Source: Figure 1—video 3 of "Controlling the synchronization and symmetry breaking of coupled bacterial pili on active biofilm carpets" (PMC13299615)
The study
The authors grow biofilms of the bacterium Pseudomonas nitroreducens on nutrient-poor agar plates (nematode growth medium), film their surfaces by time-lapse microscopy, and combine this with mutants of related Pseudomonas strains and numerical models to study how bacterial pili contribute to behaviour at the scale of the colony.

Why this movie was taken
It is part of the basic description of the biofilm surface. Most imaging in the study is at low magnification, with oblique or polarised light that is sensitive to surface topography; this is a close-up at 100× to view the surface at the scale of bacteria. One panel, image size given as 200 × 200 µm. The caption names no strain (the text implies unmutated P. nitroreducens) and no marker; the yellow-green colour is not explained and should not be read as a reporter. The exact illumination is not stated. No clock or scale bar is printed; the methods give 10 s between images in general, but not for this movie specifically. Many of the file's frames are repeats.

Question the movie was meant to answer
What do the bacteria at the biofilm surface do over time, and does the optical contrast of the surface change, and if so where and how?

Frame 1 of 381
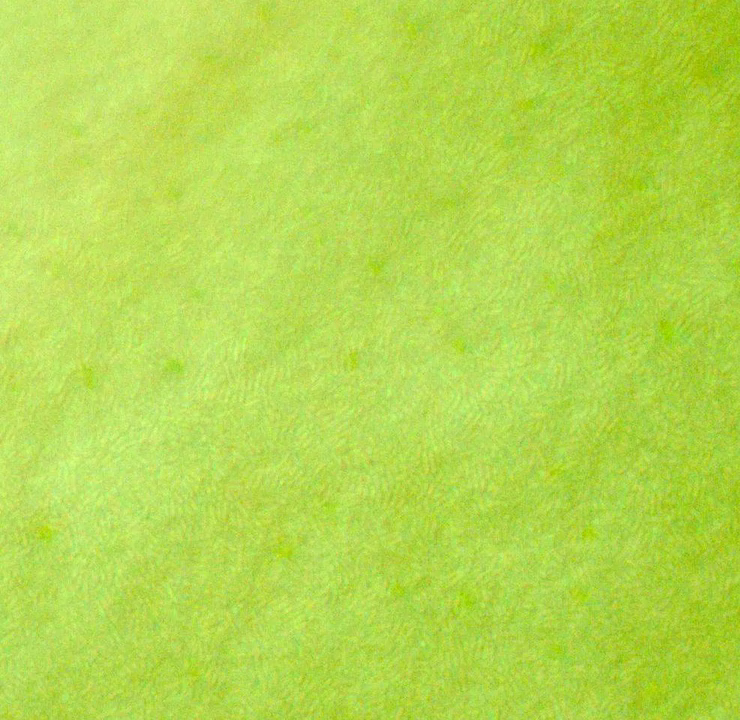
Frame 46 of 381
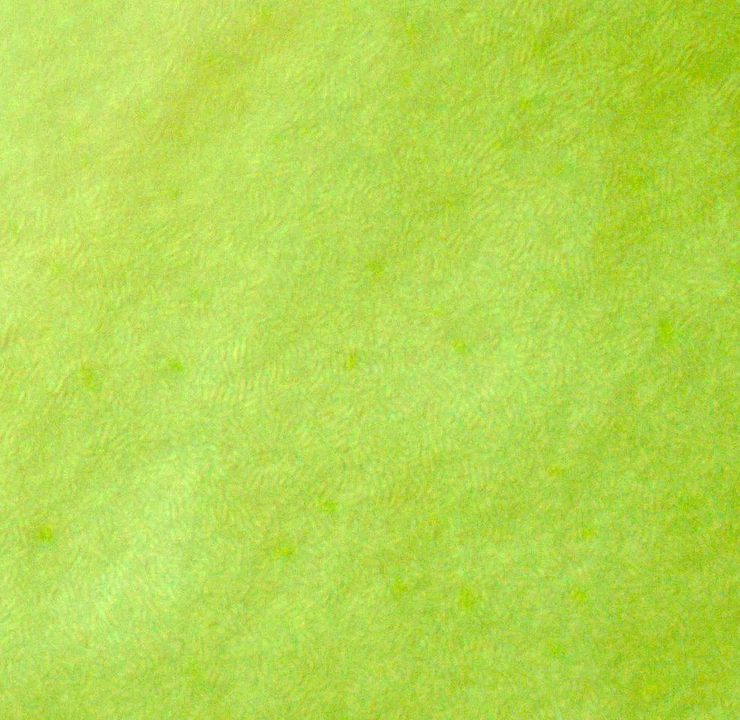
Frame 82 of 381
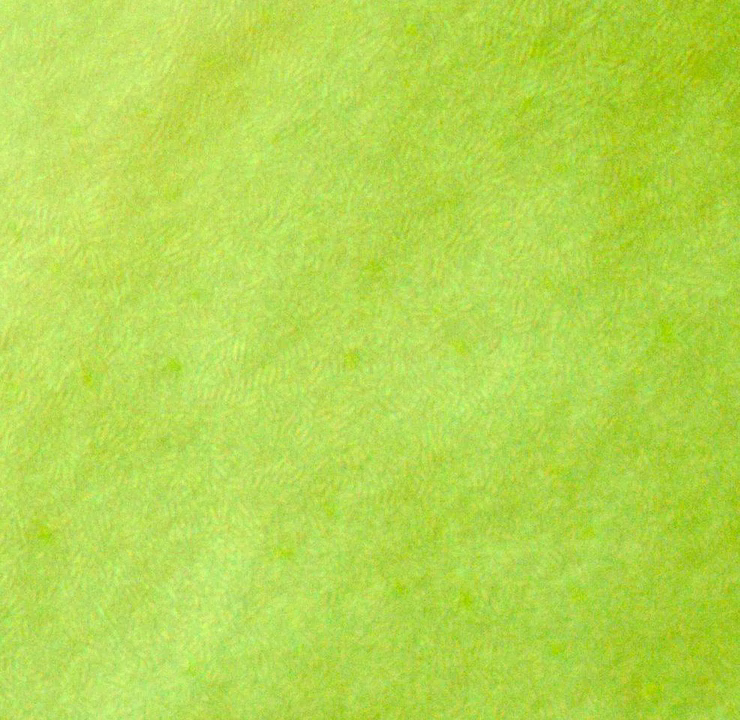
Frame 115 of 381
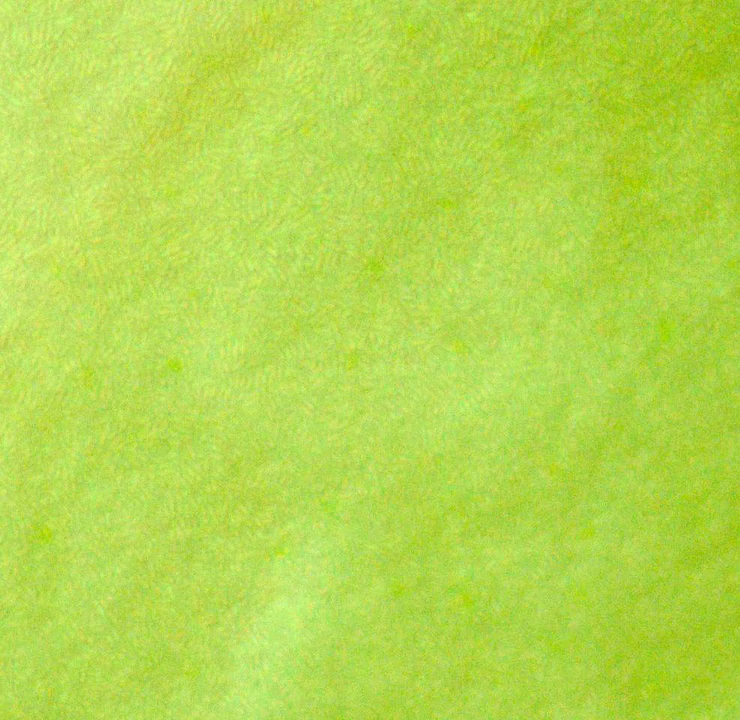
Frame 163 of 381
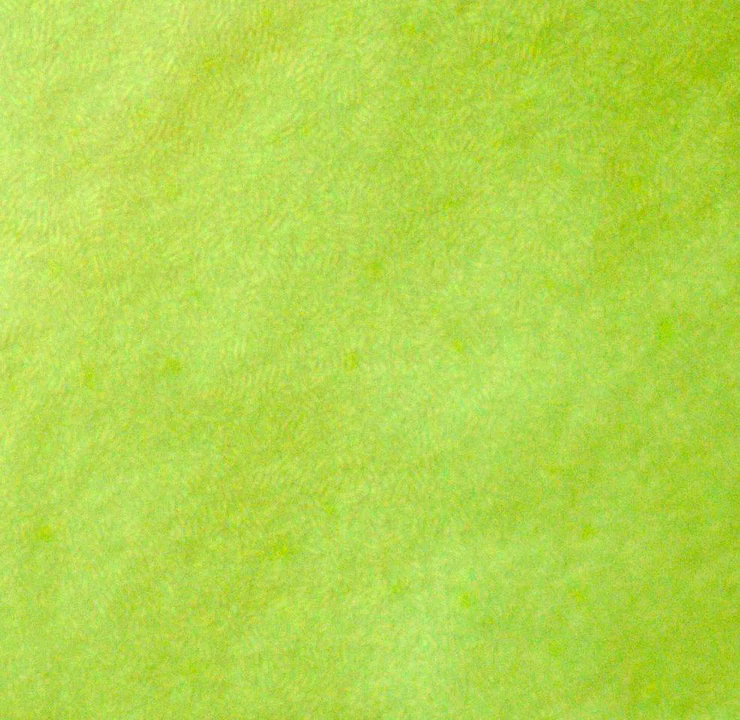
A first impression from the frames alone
One deformation front circles a fixed region of the biofilm and begins a second turn: a rotating spiral wave in a bacterial layer. The bright band swings round its inner end (1-211). A dull part then unwinds from the same region (about 206-337), and a pale patch reappears at the starting site (337-379). Bright and dull contrast therefore read as one front seen from different slope directions. A source that renews itself with no visible trigger fits an excitable or oscillatory medium (known from other systems) better than a draining bulge. The pale patch at 379 is smaller than the band at frame 1, so one period is probably slightly longer than the movie. Only about one turn is seen, so persistence is inferred.

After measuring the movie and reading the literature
One rotating spiral wave in a bacterial mat
The bright and dark bands are best read as one surface wave that makes almost one turn around a spot inside the field and seems to start another; the source paper already describes such spiral waves on these biofilms.

What cannot be shown comes first. The movie holds slightly less than one turn of one front, so a fixed core and a constant period over several turns cannot be tested in it. My winding test also turned out weaker than it looks: it gives the same answer when the last 25 unique frames are removed, and a shuffled map passes in 21.5% of tries. It supports ordered rotation about one point, not a closed loop.

Within those limits the reader's observation holds. With the fixed background removed, a bright band swings anticlockwise below a point near (50,112) um and leaves at the right; a dark arc then grows from the same region and leaves at the upper left. Rotation centres lie in one compact cluster: 95 of 1,443 loop positions, with no winding at the other 1,348. As the dark arc leaves, one pale patch appears about 40 um inside the field, on the side where the first band lay. It grows from about 100 to over 750 um2 and spreads outward, survives two other baselines and appears in all three channels. It neither faded by the last frames nor entered from outside, the reader's conditions for refutation. The start of a second turn rests on this one patch.

That bright and dark are one front is inference. The paper shows that contrast reverses with direction under oblique light, and the pattern obeys that rule. Against it stand two sectors without contrast, gaps of 11-46 um at the right and a speed difference: 4.1-4.6 um per unique frame along two downward rays, 1.8-2.7 along four upward ones. The last may be optical.

Lasting rotation is seen in one of the four other movies opened. In Figure 1 video 1, phase singularities stayed in place for over half of 135 frames at 26 edge-strip sites and 143 interior sites, against one on bare agar. The same test failed in Figure 3 video 1, where sampling was too coarse; the other two could not be judged.

Cause is untested here. Excitable and self-oscillating media cannot be told apart, and the authors' model mixes both. The role of pili rests on their PA14 mutants.

None of this is new in kind. The source paper (opened) reports spiral waves, period, contrast rule and defect cores on this organism. It does not say that this close-up shows a spiral: a caption-level addition. At 10 s per image the turn would exceed 21 min, against a stated 2-7 min, so this movie was probably taken faster.

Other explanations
1. Draining or relaxing bulge: about 2%. Against: one-way rotation about one point and a new patch growing as the old front leaves.
2. Two unrelated waves, one bright and one dark: about 3%. For: two sectors without contrast and nearest gaps of 11-46 um at the right; bright and dark parts also differ in speed. Against: a common centre and sense, and the known contrast rule.
3. Illumination, focus or drift artefact: below 1%; drift 0.6 um.
4. Pale patch is slow recovery behind the dark front rather than a new front: about 10%. For: faint pink recovery is visible behind the arc, and only one patch is seen. Against: it is local, growing, moving outward and survives two quiet-frame baselines.
5. Excitable versus limit-cycle medium: cannot be separated. The authors model limit cycles with nonreciprocal coupling and an excitability term.

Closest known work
PMC13299615 (opened; the source) is the nearest known paper: same organism, plates, contrast rule and spiral waves. Left as new: only that this close-up shows one spiral centre. Liu et al 2024a, cited there for pili-driven spiral waves in P. aeruginosa, was not found in PubMed Central by my searches, so known only through that citation. PMC13710842 (Dictyostelium multi-armed spirals; abstract only, not opened): migrating cells, different system.

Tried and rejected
Winding number as proof of a closed loop: rejected, since it survives removal of the last 25 unique frames and a shuffled map gives +1 in 21.5%.
Period from a straight fit (112 unique frames per turn): rejected, as it spans blind sectors and conflicts with the patch still being smaller than the first band.
10 s per unique frame: doubted, since over 127 frames would exceed 21 min against 2-7 min in the text. Faster capture (about 1-3 s) is likelier; no clock.
Phase test in Fig 3 video 1: unusable; peak 2.5 kept frames, near the sampling limit, and 536 singularities per frame.

